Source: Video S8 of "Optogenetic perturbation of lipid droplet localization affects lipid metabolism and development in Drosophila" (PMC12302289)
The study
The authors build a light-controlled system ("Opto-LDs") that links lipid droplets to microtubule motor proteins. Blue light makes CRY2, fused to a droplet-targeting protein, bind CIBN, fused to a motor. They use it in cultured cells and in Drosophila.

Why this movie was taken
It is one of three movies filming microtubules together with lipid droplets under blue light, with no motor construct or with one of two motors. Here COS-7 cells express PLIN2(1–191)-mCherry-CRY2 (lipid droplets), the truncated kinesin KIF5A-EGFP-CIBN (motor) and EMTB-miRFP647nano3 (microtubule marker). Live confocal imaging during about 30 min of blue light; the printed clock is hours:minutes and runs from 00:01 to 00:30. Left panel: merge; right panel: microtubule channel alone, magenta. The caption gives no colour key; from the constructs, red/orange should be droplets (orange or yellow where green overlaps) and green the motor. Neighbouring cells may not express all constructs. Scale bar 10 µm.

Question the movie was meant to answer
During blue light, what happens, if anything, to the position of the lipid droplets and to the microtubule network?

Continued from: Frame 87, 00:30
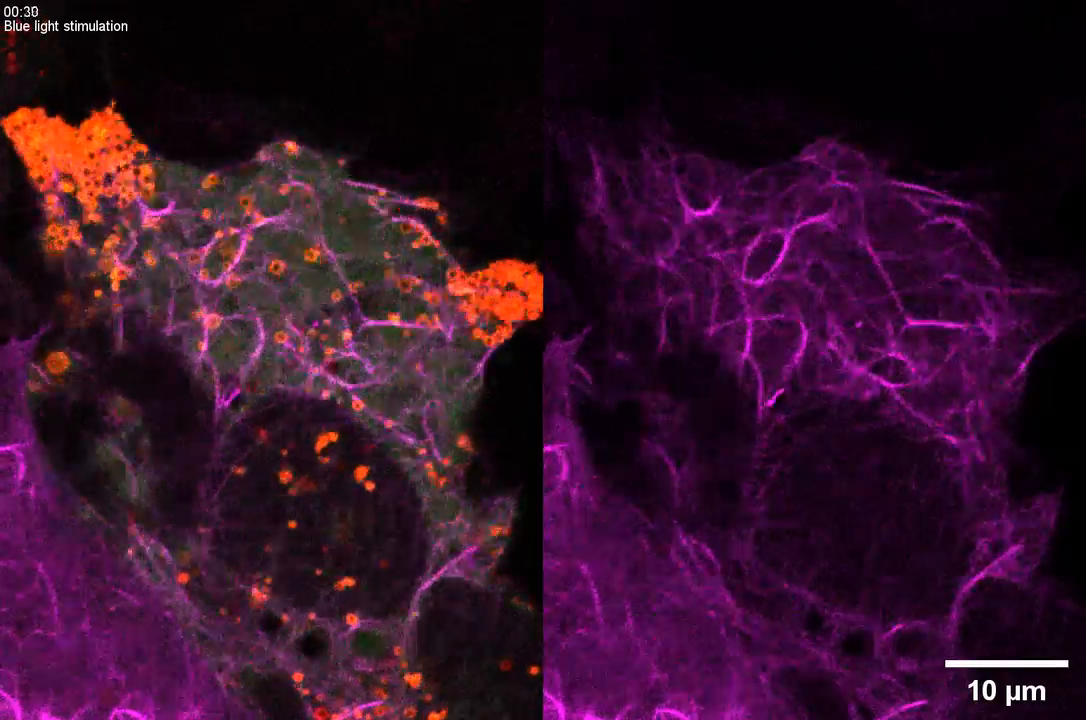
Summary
Blue light lets PLIN2(1–191)-CRY2 on lipid droplets bind KIF5A-CIBN, giving the droplets a motor that walks toward microtubule plus ends, most of which probably face the periphery. At 00:01 the droplets are clustered mainly between nucleus and free edge. By 00:03 the clusters are loosening, and by 00:06 droplets collect in the extension and in rows near the pointed corner. Delivery then slows. By 00:17 the extension is packed and a wedge has formed at the corner, and from 00:25 to 00:30 both stores stay dense while single droplets remain between them. The two stores hold about 6% of the in-focus droplet signal at 00:01 and about 60% at 00:30. Signal beyond the nucleus falls by about half, but some droplets gather within its outline and stay.

The microtubules change shape throughout. Arcs appear early, a tall hairpin stands at 00:17, it has collapsed into crossing segments by 00:25, and a nearly closed loop is present at 00:30. Motor forces acting against drag and anchorage could produce this bending, from droplet-bound KIF5A or from free KIF5A crosslinking tracks. In other cells, kinesin-1 stepping can also damage and fragment microtubules (PMC10022682).

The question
During blue light, droplets move from around the nucleus to two peripheral stores, and the microtubule network bends, loops and rearranges while remaining extensive. The movie answers the droplet part clearly for this cell: compare 00:01 with 00:06, then 00:17 and 00:30. It shows the network change clearly too (00:01, 00:17, 00:25, 00:30), but only partly answers its cause. In the companion motor-free movie, droplets stay around the nucleus and the main bundles keep their course under the same kind of light. Its microtubule pattern correlates at about 0.9 between images 1.5 minutes apart, against about 0.65 at one minute here. This makes blue light or normal remodelling alone an unlikely cause, although that single cell has thicker, perhaps stiffer bundles. It contains no motor, so it cannot separate droplet-bound from free KIF5A; that needs pre-light frames, a motor that cannot bind droplets, and repeats. Focus shifts may add to the changes, and the neighbour's bundles also alter late.

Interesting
1. Droplets fill the extension and corner, not the whole margin; the study's two-cycle KIF5A movie also shows a few discrete peripheral stores. Plus ends may converge at such sites. Beyond the extension's droplets, EMTB and KIF5A signals fade together between about 00:09 and 00:15. Displaced tracks alone would not remove the motor too, so thin distal cytoplasm probably retracted or left focus. I am confident of the two stores, unsure about the fading. Test: EB3 comets before light, with z-stacks and a membrane marker.

2. Packed droplets still show separate unlabelled cores at 00:30, so gathering them has not caused obvious wholesale fusion. In the two-cycle movie, packed stores loosen into separate droplets in the dark. Their coats may keep them apart, while CRY2, which also self-associates in blue light (PMC5601944), might help hold packed droplets together. I am moderately sure, since small fusions could be missed. Test: neutral-lipid dye, droplet volumes in 3D, and a CRY2 variant with low self-association.

3. Droplets accumulate within the nuclear outline: few are visible there at 00:01, and their signal rises about sevenfold by 00:19 and then stays level. They may move over or under the nucleus along tracks there, be held by contacts, or come into focus. The rise is clear; location and cause are guesses. Test: z-stacks with nuclear-envelope and ER markers, and KIF5A signal per droplet.

